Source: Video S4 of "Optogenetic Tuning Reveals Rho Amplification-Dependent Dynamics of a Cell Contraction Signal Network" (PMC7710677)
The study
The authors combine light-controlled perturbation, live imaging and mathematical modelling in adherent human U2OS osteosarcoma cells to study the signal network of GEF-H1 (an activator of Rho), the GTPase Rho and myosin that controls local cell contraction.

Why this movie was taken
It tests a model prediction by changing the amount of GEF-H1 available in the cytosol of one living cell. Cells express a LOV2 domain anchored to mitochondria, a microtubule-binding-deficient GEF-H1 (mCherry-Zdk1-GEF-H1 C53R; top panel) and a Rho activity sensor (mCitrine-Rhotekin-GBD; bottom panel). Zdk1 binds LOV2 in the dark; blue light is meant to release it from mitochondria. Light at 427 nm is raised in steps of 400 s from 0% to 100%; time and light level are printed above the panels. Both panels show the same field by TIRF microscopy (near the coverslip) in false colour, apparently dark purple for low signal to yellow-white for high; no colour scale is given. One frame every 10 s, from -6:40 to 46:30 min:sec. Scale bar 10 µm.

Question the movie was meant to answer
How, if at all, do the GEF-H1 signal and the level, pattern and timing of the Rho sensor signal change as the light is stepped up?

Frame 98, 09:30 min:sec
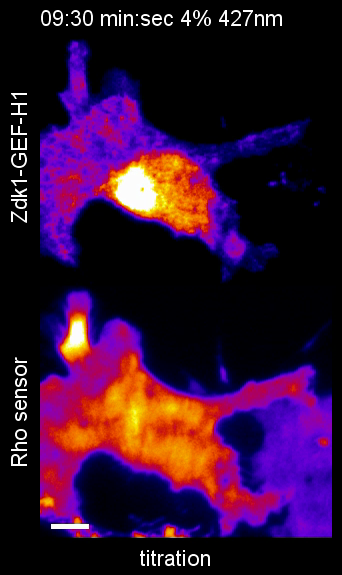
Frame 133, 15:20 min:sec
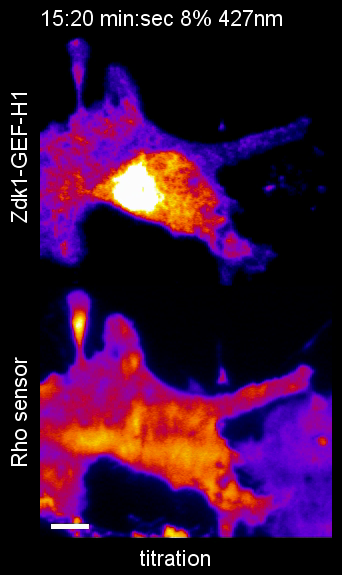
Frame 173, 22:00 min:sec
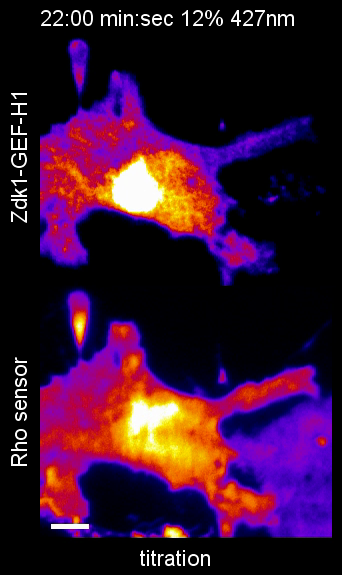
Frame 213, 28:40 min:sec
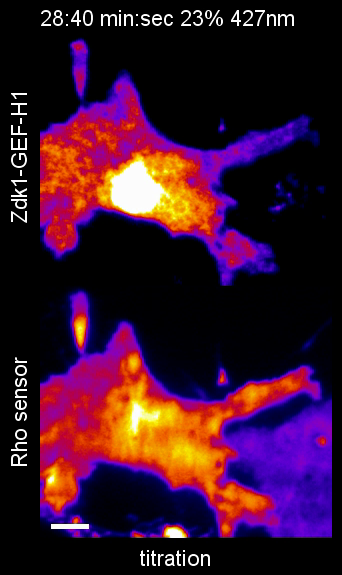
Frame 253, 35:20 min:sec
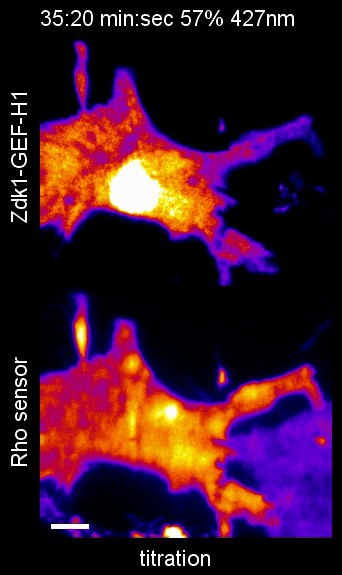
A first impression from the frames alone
One major Rho episode per light level, arriving sooner after each step. Seen: from 4% to 57%, each light level contains one main rise of the Rho sensor in the central cell (about 09:00-10:00, 15:20-17:30, 22:00-22:10, 28:10 and 34:20). The delay after the step falls from minutes to about one minute, and another rise follows the 100% step. Inference: either an intrinsic rhythm of about 6 min happens to match the 400 s steps, or the steps entrain the excitable network 1:1, with each jump in free GEF-H1 triggering one pulse that then adapts. Some rises begin before a step, which favours the rhythm. The matching intervals still leave the two readings hard to separate, and this affects whether the movie shows oscillation at a set GEF-H1 level or a series of step responses.

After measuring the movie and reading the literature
Rho pulses probably keep their own rhythm
As the activator GEF-H1 was freed in steps of light, one part of one cell showed one Rho pulse in each of five light levels, but two other cells also pulsed repeatedly under unchanging light, so the match with the steps is probably, though not certainly, a coincidence of timing.

Entrainment itself could not be tested: there is one staircase, one cell and one step length. What can be asked is whether the pulses need the steps.

In this network GEF-H1 activates Rho, Rho recruits more GEF-H1, and myosin later shuts Rho off, so activity comes in pulses. In the upper centre of the cell the first reader's count is right: pulses at 9.2, 17.0, 22.0, 28.0 and 34.5 min, in 5 of 5 levels from 4% to 57%. Peak delays are 2.5, 3.7, 2.0, 1.3 and 1.2 min, a falling trend but not a steady one, and 2 of 5 pulses begin to rise at or just before the step. At 100% there is only a broad low hump. The pattern is regional. On the left, delays lengthen from 2.7 to 3.5 min; of 44 usable tiles 32 shorten and 10 lengthen; and at 57% 58 of 81 tiles have no peak. Travelling waves make timing depend on place.

Pulses do not need steps. Under constant full light in Video S5, one cell pulsed at 8.7, 14.7 and 23.0 min, and the centre of the other at 1.0, 6.3, 11.0 and 19.3 min (Fig. S4). A third cell without light steps repeated about every 4-5 min. A 6.3-min rhythm ignoring the steps would give one pulse in each of five levels half the time. Peak times across tiles fit a 6.0-6.25 min spacing better than 6.67 min.

Several results speak the other way. With the paper's average period of 248 s the match would be rare, 0.7% of draws. All five short delays together have a chance of 13-27%. Two peaks in the first Video S5 cell came about 20 s after light was stepped down. The authors' model also shows step-influenced timing at 400 s. So I put an independent rhythm at about 65% and some entrainment at about 25%.

A small Rho rise also follows 4 of 7 steps within about 20 s. The test was chosen after seeing the data, the GEF-H1 signal shows no clear matching change, and the neighbour cell had raw jumps at two steps. It resembles the acute response in Fig. 2D, but its cause is untested.

The paper plots the pulses under the staircase in Fig. 3D and the constant-light trains in Fig. S4B,D. I found no discussion of step timing in the passages read. What is added is a caution about the step length, which the paper's own constant-light movie largely answers.

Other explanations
1. Partial or full entrainment of the large pulses by steps: about 25%. For: box delays all under 3.7 min; main-movie tile peaks rarely fall late in the 4-12% levels; with 400 s steps the model gives one pulse per level at levels 3-6 with latencies 130, 50, 30, 60 s (even spacing); the mmc6 saturation cell fired at 1.0 min, 2.7-3 min after its previous pulse, against about 5 min for the next two intervals; activation-cell peaks follow two downward changes. Against: opposite delay trends within one cell; onset at or before the step in 2 of 5 box pulses; period scan favours 6.0-6.25 min; trains without steps in 3 of 3 cells measured. Needed and not available: other step lengths and more cells.
2. One adapting pulse per step, then silence: about 5%. Contradicted by repeated pulses in 2 of 2 constant-light LOVTRAP cells.
3. Artefact (focus, bleed-through, colour scaling): about 5%. The large pulses match the authors' raw-intensity plot (Fig. 3D). The small kink is less safe: the GEF-H1-poor neighbour jumped +2.8 and +3.4 at 2% and 4% (96th and 99th percentile), though its slope-corrected kink is inconsistent. Simple bleed-through should grow with light, but the kink fades at 57-100%.

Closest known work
Nearest opened: PMC7710677 (the source; passages and figures). Same: the pulses, staircase and constant-light trains are plotted. Left as new: only the timing analysis (regional delay trends, chance calculation, exploratory small kink). PMC11966648 (opened in passages): mathematics of the same Rho-GEF-H1-myosin system with total GEF-H1 as bifurcation parameter; no stepped or periodic drive found in those passages. By title and opening of abstract only: PMC3195090 (entrainment of simulated excitation waves by periodic forcing), PMC3009597 (phase-locking to probe oscillatory pathways), PMC11479589 (light entrainment of a bacterial gene clock), PMC12113259 (basal GEF level sets the optogenetic response). My eight searches found no report of Rho pulses entrained by GEF steps; the search covers only open titles and abstracts.

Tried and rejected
Plain level jumps in the central cell ranked only 90, 84, 91, 86 and 62nd percentile at 4-57%; the clearer kink statistic was chosen afterwards, so its rank is exploratory. The GEF-H1 kink itself was not clear (rank 2 of 40; 57-93rd percentile at 4-12%, about 40th at 23-57%), which does not support GEF-H1 as the cause. The neighbour cell showed raw jumps at 2% and 4%. The lower region of the mmc6 saturation cell shows no light-on rise. My first mmc6 trace summed RGB in misplaced regions and hid the pulses; replaced by look-up inversion in an S4A-matched box. The model run uses posterior modes with assumed GEF-H1 levels and a 60 s release time, so it is illustrative. Model staircases of other lengths were not 1:1 throughout, and at 400 s the first two levels had two pulses each, unlike the box.

